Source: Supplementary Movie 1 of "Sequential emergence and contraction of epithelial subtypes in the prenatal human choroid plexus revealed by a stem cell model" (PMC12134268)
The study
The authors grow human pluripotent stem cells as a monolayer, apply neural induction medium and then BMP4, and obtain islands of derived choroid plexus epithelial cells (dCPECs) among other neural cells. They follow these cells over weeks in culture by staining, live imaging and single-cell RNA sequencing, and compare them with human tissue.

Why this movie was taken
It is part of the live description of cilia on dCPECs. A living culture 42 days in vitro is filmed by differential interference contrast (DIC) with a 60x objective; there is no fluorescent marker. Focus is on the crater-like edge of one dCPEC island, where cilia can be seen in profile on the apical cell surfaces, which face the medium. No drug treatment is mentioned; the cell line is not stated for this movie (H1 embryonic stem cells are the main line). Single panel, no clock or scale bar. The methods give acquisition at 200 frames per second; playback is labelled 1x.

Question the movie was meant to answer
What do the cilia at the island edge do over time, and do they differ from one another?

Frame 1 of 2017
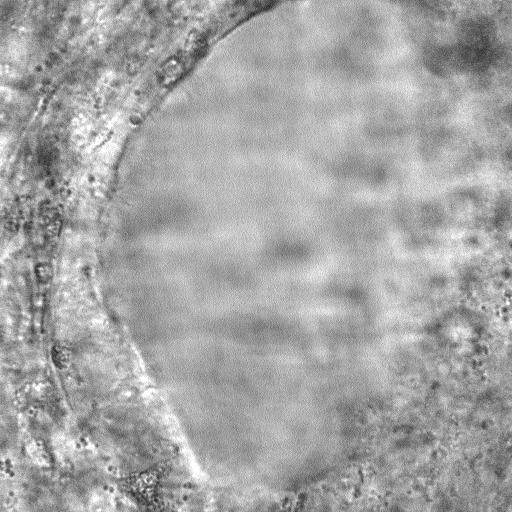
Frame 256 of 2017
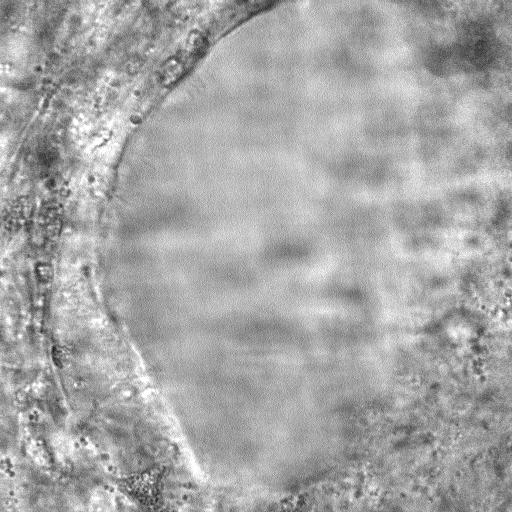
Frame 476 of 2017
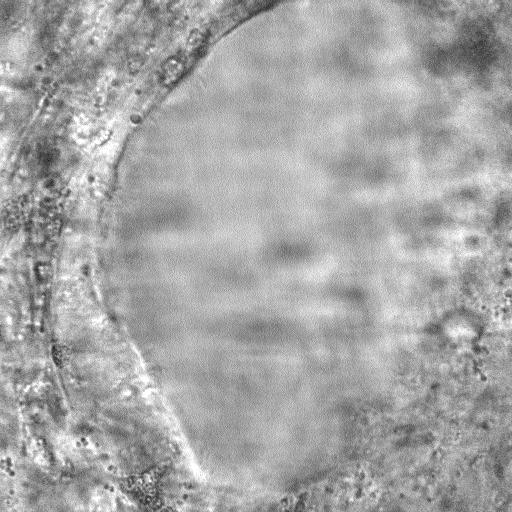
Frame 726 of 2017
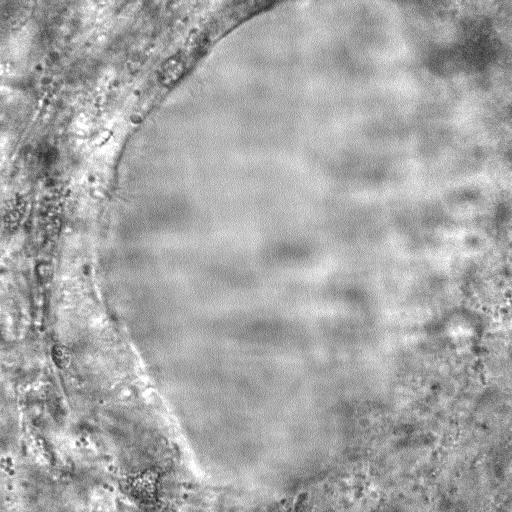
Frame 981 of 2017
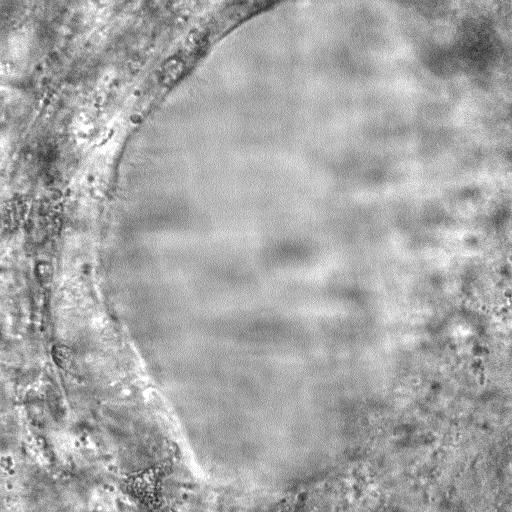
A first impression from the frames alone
Fast and slow cilia persist side by side on one epithelial border. Measured fast change keeps a stable order for about 10 s: about 3.7 times cell-free medium at the start of the straight stretch, about 2.9 between tuft and large-vesicle cell, 1.9 at the tuft and 1.6 beside the vesicle-rich cell. Flow or vibration should affect close neighbours more alike. The differences may reflect motor content, maturation stage, shaft length or stiffness. Choroid plexus cilia in other animals vary in structure and can be motile only transiently, so a culture caught between states is plausible. It is not known whether fast and slow shafts belong to different cells or to the same cell.

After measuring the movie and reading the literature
Nearly still and beating cilia sit side by side
On one edge of a lab-grown human choroid plexus island, one sharply visible row of cilia hardly moves during the clip while cilia a short way along the same edge flick rapidly, a variation the authors already describe.

The decisive test, filming each cilium in its own focal plane, cannot be run on this movie, and the first reader's stable four-step ranking did not survive. The detector noise rises towards the left and right of the frame, inflating ratios at the border. After correction the vesicle-rich cell is above the tuft in 20 of 20 sub-windows, not below it, and the straight start beats its rival patch in only 11 of 20. Some patches also change: C and D quicken during the clip.

A local difference in beating remains. Of 33 tiles along this one border, 20 are quiet and 13 active: 5 always fast, 4 always slow, 4 mixed. None of 40 cell-free tiles reached the same cut-off. So this is a spread with clear extremes, not two clean classes. Plainly in-focus still shafts are seen at one place, beside the vesicle-rich cell: a row that stays sharp in single frames and in averages of ten or fifty kept frames, and runs as lines through a kymograph. About 35 pixels away shafts change position between kept frames. The tuft is a weaker second example.

Focus alone is unlikely. The speed measure divides out contrast, and blurring the pixels barely moves it: about 0.4 stays 0.4-0.5 at the still row, about 0.8 stays above 0.7 at the fastest patches. Numerical blur is not true DIC defocus, though, and the quiet tiles may have no shaft in focus. Patch activities are uncorrelated, which speaks against vibration. A simpler line-profile correlation failed to separate the groups, because static background dominated.

Movie 2 repeats the fast patches, but only 1 of 11 active regions is slow throughout, and I could not verify it as a cilium. In Movie 3, at 110 days, shafts stay in place in the frames viewed; its different noise and possibly timing make it a qualitative control. Beat frequency cannot be measured from every fourth frame, and the real duration is uncertain.

Seen: nearly still and beating groups on one border. Untested: whether groups are cells, and whether the cause is motor content, maturation, length, stiffness or beat direction. Maturation or loss of motility is plausible, since 103 of 131 axonemes were 9+2.

The source paper already states and plots heterogeneous motility at this age; Supplementary Fig. 8 adds no motility data. Stable beat-frequency patches are known in zebrafish. What is new is small: one in-focus example of the two extremes side by side.

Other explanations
1. Focus or contrast only: about 10% as the whole cause. Against: the still row is sharp and blur does not turn fast into slow. Limit: numerical blur is not DIC defocus, and the 20 low-activity tiles, including the straight stretch, may simply have no shaft in focus.
2. Vibration, flow or drift: under 5%. A weak line near 0.26 cycle per kept frame is seen in static structures, not as a distinct peak in fast patches; patches are uncorrelated. Slow wandering of the still shafts could be flow or drift.
3. Scanner noise pattern: explains the inflated left-edge ratios, not patches absent from 40 of 40 cell-free tiles.
4. Shaft length, stiffness, or beating towards the observer: about 20%, untestable in one focal plane.
5. Intermittent beating: about 35% as a contributor; 4 of 13 active tiles are mixed across blocks, though some of that may be measurement scatter around my cut-off.
6. Fast and slow cilia within one cell: undecidable without a border marker.

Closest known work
Nearest: PMC12134268 (source, opened): same cells and age, same heterogeneity, cilium by cilium; what is left is that an in-focus nearly still row adjoins fast groups on one border. PMC9940908 (opened): zebrafish nose and adult tela choroidea; beat frequency in patches, constant over 10 min in the nose, cilia of one cell beating alike; differs in organism and tissue, and no nearly still shafts in the passages read. PMC4325912 (opened): review, mouse CPEC cilia motile only around birth; not side by side. PMC5651853 (opened): three speed classes of ependymal cilia in different parts of the ventricle. PMC13675167 (opened): CPEC cilia with mixed sensory and motile features. PMC11870595 (preprint, opened): ependymal beat-frequency heatmaps. Nonami 2013 was not opened.

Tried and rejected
Beat frequencies (spectra flat and undersampled at every 4th frame). A low-over-high-frequency power ratio missed the cilia. Line-profile correlation did not separate the classes: lag-1 values were vesicle-rich cell 0.70, B 0.64, C 0.66, straight start 0.65, cell-free 0.60, because static background dominates. Connected-component grouping put most activity inside tissue, with drift-like values, and merged patches. Raw ratios to mid-lumen replaced for the column noise floor. The first Movie 2 sub-region run failed, repeated in a check. Not possible here: refilming in other focal planes, cell-border or dynein staining, full frame rate.

